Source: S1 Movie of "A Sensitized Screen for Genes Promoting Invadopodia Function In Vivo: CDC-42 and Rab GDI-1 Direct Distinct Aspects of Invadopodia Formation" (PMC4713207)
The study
The authors use RNAi screening, mutants and live imaging in C. elegans larvae to look for genes that control invadopodia, small F-actin-rich membrane protrusions that the anchor cell, a specialised uterine cell, uses to cross the basement membrane towards the vulval cells.

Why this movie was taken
It is the wild-type reference for invadopodia tracking, to be compared with RNAi-treated animals. It shows one anchor cell in a living, anaesthetised animal, in ventral view of the surface facing the basement membrane, before the membrane is breached. Left panel: F-actin, reported by mCherry::moeABD expressed in the anchor cell (shown in white/grey). Right panel: the same F-actin signal with magenta spots overlaid; the spots are not a fluorescent marker but are assigned by software, using a threshold from isosurface renderings of F-actin, to mark invadopodia. Spinning disk confocal, one frame per minute, 24 min in total, played at 10 frames per second. No clock is printed. Scale bar 5 µm.

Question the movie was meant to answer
Where are invadopodia found on this surface of a normal anchor cell, and how do their number and position behave over time?

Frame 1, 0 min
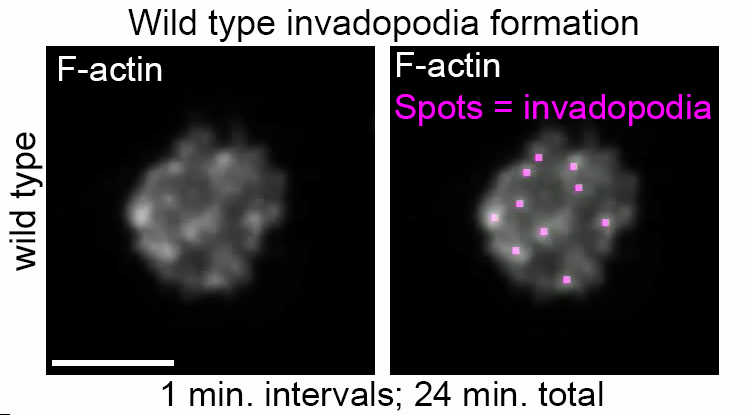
The anchor cell is pressing its invasive surface against the basement membrane that separates it from the vulval cells, and it is already armed with several invadopodia. We look straight onto that surface, about 6 to 7 µm across. The probe mCherry::moeABD binds actin filaments through the moesin actin-binding domain, so brightness reports how much F-actin lies at each place, not how fast it assembles.

From other work, netrin and integrin signalling polarise this cell toward the membrane, and Rho-family GTPases with Arp2/3 regulators and cofilin build and recycle the actin that pushes each protrusion. Most invadopodia are known to be short-lived, until one breaches the membrane and a larger protrusion follows. The movie tests where they form and how long they last in a normal cell, as the baseline for the RNAi animals.

At this moment F-actin is concentrated in many foci and short ridges separated by dimmer cortex, and the software scores ten as invadopodia. They are scattered over both the interior and the margin, the brightest at one edge, so the cell has not committed to a single site. Some actin-rich patches carry no spot, probably because they fall below the threshold. One frame cannot show turnover.

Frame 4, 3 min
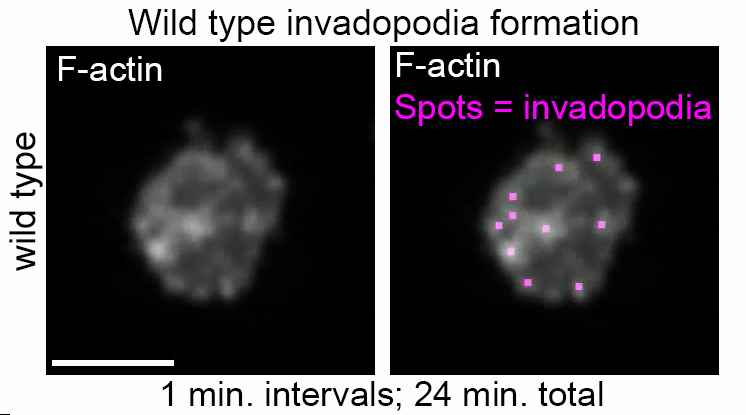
The anchor cell is rebuilding its invadopodia minute by minute while keeping roughly the same number: the software scores 10, 12, 8 and then 10 again. The brightest edge invadopodium of the first frame loses its F-actin within a minute. Near the middle of the surface, a modest focus roughly doubles its F-actin above the cortex by 1 min, peaks at 2 min as a core about 1 µm across, and by 3 min has lost about two-fifths of that excess, though it is still scored. As it fades, a neighbour toward one margin gains F-actin, and new spots appear along the margin.

This central rise and fall probably reflects a burst of branched assembly overtaken by severing and disassembly, but retraction out of the focal plane could look similar. Not all sites are equally brief: the central site, its bright neighbour and one across the surface are scored throughout, perhaps by persistence or by re-use of a favoured site. Weak spots that come and go may simply be crossing the threshold.

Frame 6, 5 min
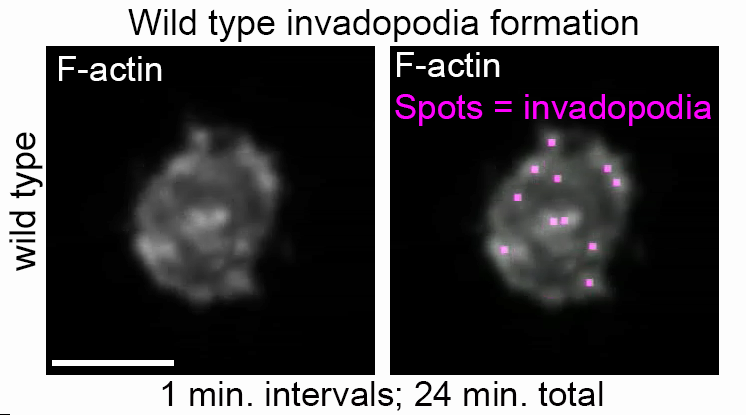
The anchor cell gathers F-actin again at its central site, though only modestly, so the site looks more like a lasting patch whose F-actin rises and falls than one that is lost and rebuilt. F-actin there loosens into a diffuse patch by 4 min, with a bit under half the excess over the cortex that it had at 2 min. By 5 min it condenses into a bright ridge about 1.5 µm long, recovering to about half. It never drops to the level of the surrounding cortex and is scored at every minute. The software now scores two adjacent invadopodia, though it could be one elongated structure.

The margin turns over too. An edge focus flares at 4 min and dims by 5 min, while F-actin rises further along the same edge, where two spots are now scored. A small projection beyond the rim also gains F-actin and is newly scored. The long-scored marginal neighbour persists but spreads and dims.

The count goes 10, 8, 11, so loss and assembly stay roughly balanced. Local actin nucleation fed by subunits recycled from dismantled sites could explain this, but neither is visible here.

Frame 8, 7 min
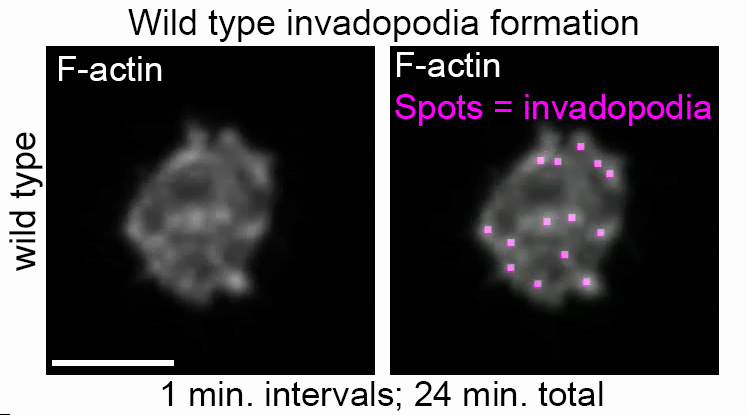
The anchor cell is redistributing F-actin into more, mostly weaker invadopodia. The re-armed central ridge does not hold: by 6 min its F-actin spreads into an oblique, dimmer band reaching toward the long-scored marginal neighbour, which brightens. By 7 min that neighbour has dimmed again, and the centre carries two more widely spaced weak foci. The central site therefore stays active, but each intense phase lasts only a minute or two. The band could be filaments linking the two sites or separate sites assembling between them; the images cannot tell.

One marginal focus behaves differently: it gains F-actin by 6 min and remains a compact, bright site at 7 min. On the opposite margin, the small projection loses its score but keeps some F-actin, while a neighbouring projection is newly scored.

The count goes 11, 11, 14, with new sites mainly around the margin. This probably reflects dispersed nucleation, though weak foci crossing the threshold may inflate it.

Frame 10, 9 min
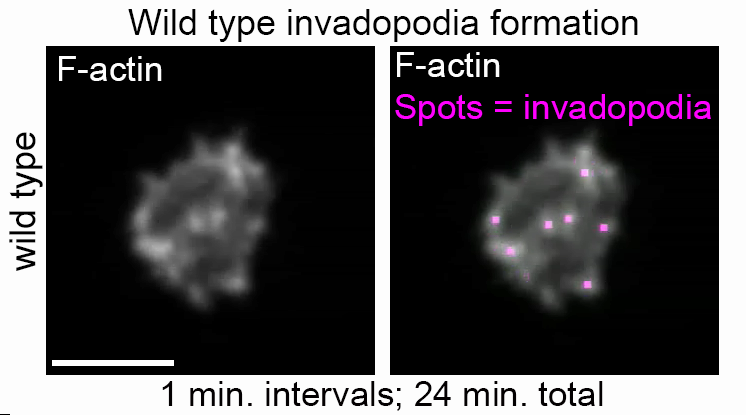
The anchor cell is concentrating F-actin into fewer, in places stronger, sites: the count falls from 14 to 10 to 7, so assembly and loss are less tightly balanced from minute to minute than the early counts suggested. At 8 min the F-actin is smoother, with many of the weak interior spots gone and most scored sites along the margin. By 9 min it has gathered into a bright patch at one margin and a ridge running inward from a rim projection on the far side.

The central site stays active, spreading into one broad patch at 8 min and then resolving into two compact foci. The marginal focus that brightened at 6 min is declining slowly: by 9 min it has lost only about a quarter of its excess F-actin and is still scored, so it outlasts the one- to two-minute peaks seen in the interior.

The rim also becomes more jagged, with actin-containing projections that are mostly unscored. Competition for a shared pool of actin or nucleators could favour a few sites, but threshold crossing probably exaggerates the fall.

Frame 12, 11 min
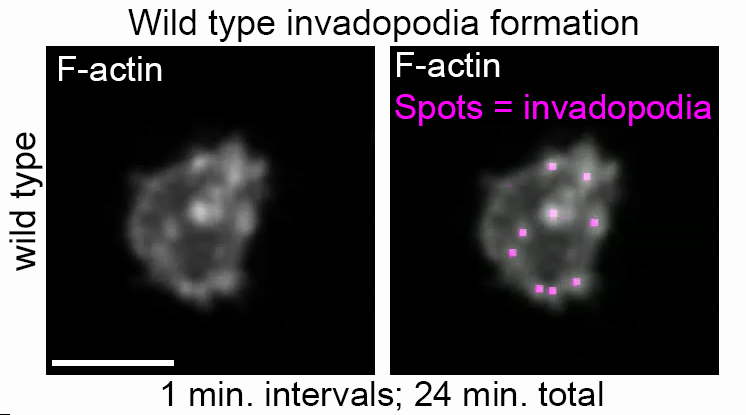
The anchor cell re-arms its central site as one intense invadopodium, far stronger than its modest condensation at 5 min. The two central foci brighten and become joined by 10 min. By 11 min F-actin is concentrated near the position of one of them, at about three-quarters of the 2 min peak, while the other is left as an unscored shoulder. One site probably out-assembled its neighbour, though the two could have fused. Because this spot has been scored throughout, something local, such as retained nucleators or adhesion to the membrane, probably outlasts each burst of actin.

The margin turns over out of step with the centre. The bright marginal patch seen at 9 min is fading by 10 min and largely gone by 11 min. Across the cell, the ridge by the rim projection peaks at 10 min and then dims, while one edge goes from one scored site to two to three. A scored marginal site near the centre meanwhile gains F-actin at each minute.

The count recovers from 7 to 8 to 9 even as the centre intensifies, which weakens the idea that a strong site simply starves the others.

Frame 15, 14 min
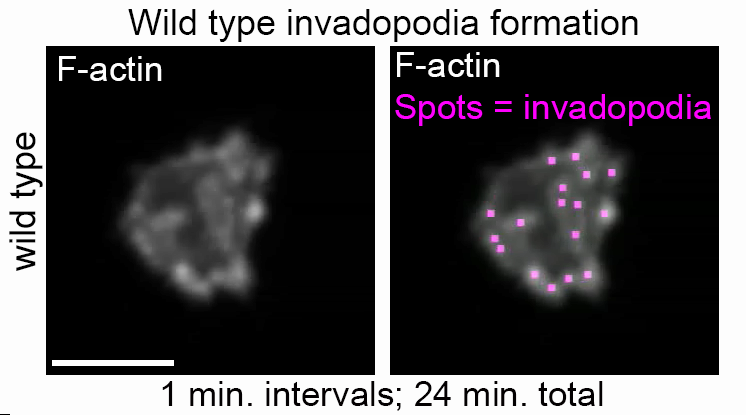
The anchor cell dismantles its intense central invadopodium, lets a marginal one take over as its strongest, and spreads the rest of its F-actin over many sites. The central focus, so bright at 11 min, is a broad, dimmer patch by 12 min. By 14 min it has become a weak, mottled band along one side of the interior, with four scored sites. This is another brief burst, perhaps ended by severing and disassembly, with small new sites nucleating in the remnants. Fragmentation of the old site would look the same.

The scored marginal focus near the centre, which was still gaining F-actin at 11 min, is the brightest in the cell by 12 min. Its F-actin stretches along the edge, then condenses into a compact spot by 14 min without losing intensity. The margin with two scored sites at 12 min now has four, and actin-poor cortex opens between the foci.

The count goes 9, 10, then 17, the highest so far, though weak foci crossing the threshold may inflate it. The 13 min image duplicates 12 min, so the rise may have taken two minutes.

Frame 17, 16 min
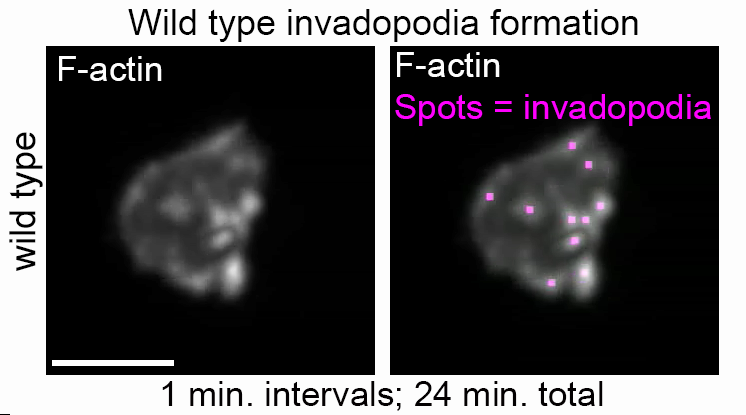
The anchor cell reverses the dispersal of 14 min, gathering F-actin into fewer, stronger invadopodia on one side of its invasive surface as the count falls from 17 to 11 to 10. Most of the drop comes in the first minute, as three of the four weak sites in the interior band are lost. Near the fourth, at the band's end, a small pair forms by 15 min and grows into a bright cluster of three by 16 min, with F-actin bridging toward the compact marginal focus. That focus stays scored and bright. A nearby rim site brightens steadily into an elongated structure about 1.5 µm long.

Elsewhere, marginal foci fade and the rim becomes smoother, but an isolated interior site across the surface stays scored throughout. This favours locally focused nucleation, perhaps drawing on subunits from dismantled sites, although tilt or a focus shift could also brighten one side. The concentration revives the shared-pool idea without proving it, and no breach is evident.

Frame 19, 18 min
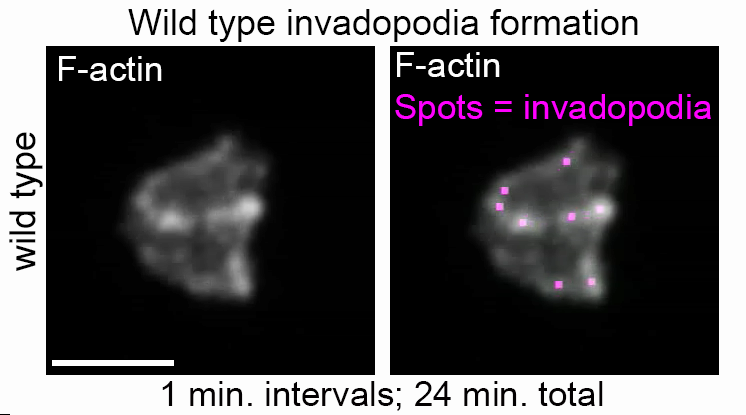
The anchor cell is no longer favouring one side: it builds F-actin across its invasive surface and then concentrates it at two separated sites. By 17 min an F-actin band links the far margin, the formerly isolated interior invadopodium and the compact marginal focus. By 18 min the band has thinned in the middle, while the interior site has become intense and the marginal focus sits at the end of a short inward ridge. Local assembly at existing sites probably drives this, though filaments could also have been drawn along the band.

The cluster of three breaks up, leaving one scored site, and the elongated rim structure dims and spreads along an edge that now curves inward. The marginal focus has stayed bright since 12 min and is still gaining F-actin, outlasting most earlier bursts.

The count goes 10, 10, 8, so the pattern is rebuilt with little change in number. A fixed tilt is now a less likely explanation for the earlier one-sidedness. No breach is evident.

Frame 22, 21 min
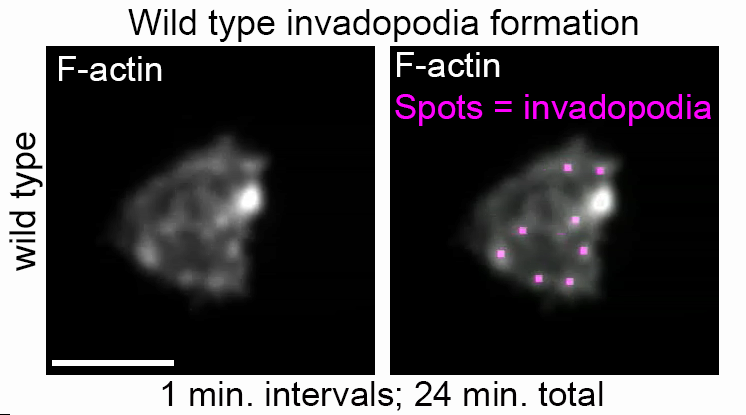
The anchor cell dismantles one of its two dominant sites while the other keeps accumulating F-actin. The intense interior invadopodium fades by 19 min, and by 20 min the band joining it to the marginal focus is a thin, wavy line with four weak scored sites, reduced to two by 21 min. The marginal focus instead continues a climb already under way, gaining about a fifth in excess F-actin by 19 min and more by 20 min. It then saturates the display, so its true level at 20 and 21 min is unknown; its core is about 1.3 by 0.9 µm at 21 min.

Bright since 12 min, this focus has lasted some nine minutes, so it probably has sustained local nucleation or unusually stable filaments. Subunits from the fading sites could feed it, but this is not shown. It could be a candidate for breaching, though the membrane is unlabelled and no larger protrusion is evident.

Elsewhere, the rim ridge breaks into small foci, and a new marginal site across the cell persists from 19 min. Visible spots go 8, 8, 9, 8; the saturated focus shows no spot at 20 and 21 min, probably because its brightness masks the overlay.

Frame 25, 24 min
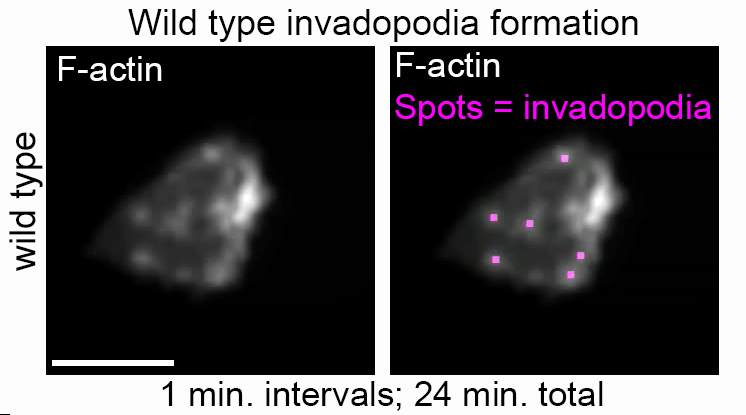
The anchor cell reshapes its dominant invadopodium from a compact focus into a ridge along the margin. By 22 min a diffuse tail of F-actin reaches inward from the focus. By 24 min the F-actin forms a streaky band about 2 to 2.5 µm long, with weaker strands beside it. This probably reflects assembly spreading to adjacent cortex as the original core loosens, though several new sites could have merged. The rim now bulges outward here, but without a membrane marker this is not evidence of a breach.

Bright since 12 min, this site has lasted about twelve minutes. Visible spots elsewhere go 8, 7, 3, 6, plus a faint one on the focus at 23 min; its core saturates the display, so its score is probably masked in the other frames. The 23 min dip coincides with a blurrier image, so it may be partly threshold loss.

The actin-rich footprint is now some 10 to 15% smaller than at the start. Overall, this wild-type cell keeps invadopodia at both interior and margin. Intense bursts are mostly brief, but favoured sites are re-used, one rim corner stays scored from 5 min on, and one marginal site persists strongly.

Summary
The anchor cell uses F-actin to build many small protrusions against the basement membrane, continually dismantling some while assembling others. Known work attributes this to integrin and netrin signalling, and to a vulval cue acting through CDC-42 (PMC4771172), with Rac and Arp2/3 driving actin assembly (PMC7815685); none is labelled here. At 0 min ten invadopodia are scored across the interior and margin. Intense phases mostly last one to a few minutes. The central site peaks at 2 min, falls by 4 min without reaching cortical level, partly recovers at 5 min, and becomes one intense focus at 11 min before dispersing. The cell alternates between spreading F-actin over many sites (14 spots at 7 min, 17 at 14 min) and concentrating it in fewer (7 at 9 min). By 18 min two strong sites dominate, one interior and one marginal. The interior one fades by 19 min, while the marginal one, bright since 12 min, climbs steadily from 16 min, saturates the display from 20 min and extends into a ridge by 24 min. Local nucleation drawing on recycled subunits probably explains this, but the movie does not show the mechanism.

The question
The movie answers this partly. Location is clear for this cell: invadopodia occupy both interior and margin throughout. About 70% lie within 1 µm of the rim, a zone holding about 60% of the area, so any marginal preference is weak, although the strongest F-actin ends up at one margin. Number usually stays around 7 to 14, peaks at 17 at 14 min, and is about 6 to 9 late on, with 4 at 23 min in a blurrier frame; the saturated site probably hides its own spot at 20 to 22 and 24 min, so those counts may be one too low. For comparison, the companion single-cell movies after cdc-42 or lin-3 RNAi average about five spots. Positions change within minutes, but re-use exceeds chance: 70% of spots have another within 0.6 µm one minute later, against 36% for random positions at matched distances from the rim, and 46% against 33% after eight minutes. Exact lifetimes are uncertain because spots carry no track identity, weak foci cross the threshold, and the 13 min image repeats 12 min. One cell cannot define the wild-type range, and no breach can be judged.

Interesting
1. Sites outlast their actin bursts. The central site is scored from 0 to 12 min while its F-actin peaks at 2 and 11 min, with a small rise at 5 min. The site that later dominates the margin may be the one scored across the surface from 0 min, apart from a gap around 5 and 6 min. Nucleators or adhesions might persist between bursts. Recurrence is clear, but identity of the sites is only moderately sure. Image F-actin with tagged integrin or an Arp2/3 activator.

2. The surface changes from rounded (0 min) to tapered (24 min), with the point opposite the dominant marginal F-actin, and its actin-rich area shrinks by about 10 to 15%. The cell may be polarising within the membrane plane, perhaps before breaching. The shape change is clear, but its meaning is uncertain, since tilt, movement or signal loss could contribute. Add plasma-membrane and laminin markers, image in 3D until breach, and test whether the persistent site predicts its position.

3. F-actin bands link separate sites at 6, 17 and 20 min. They might carry tension or be lines of new assembly. They are visible, but I have low confidence in any function. Use faster, higher-resolution imaging with tagged myosin, and cut a band by laser to look for recoil.

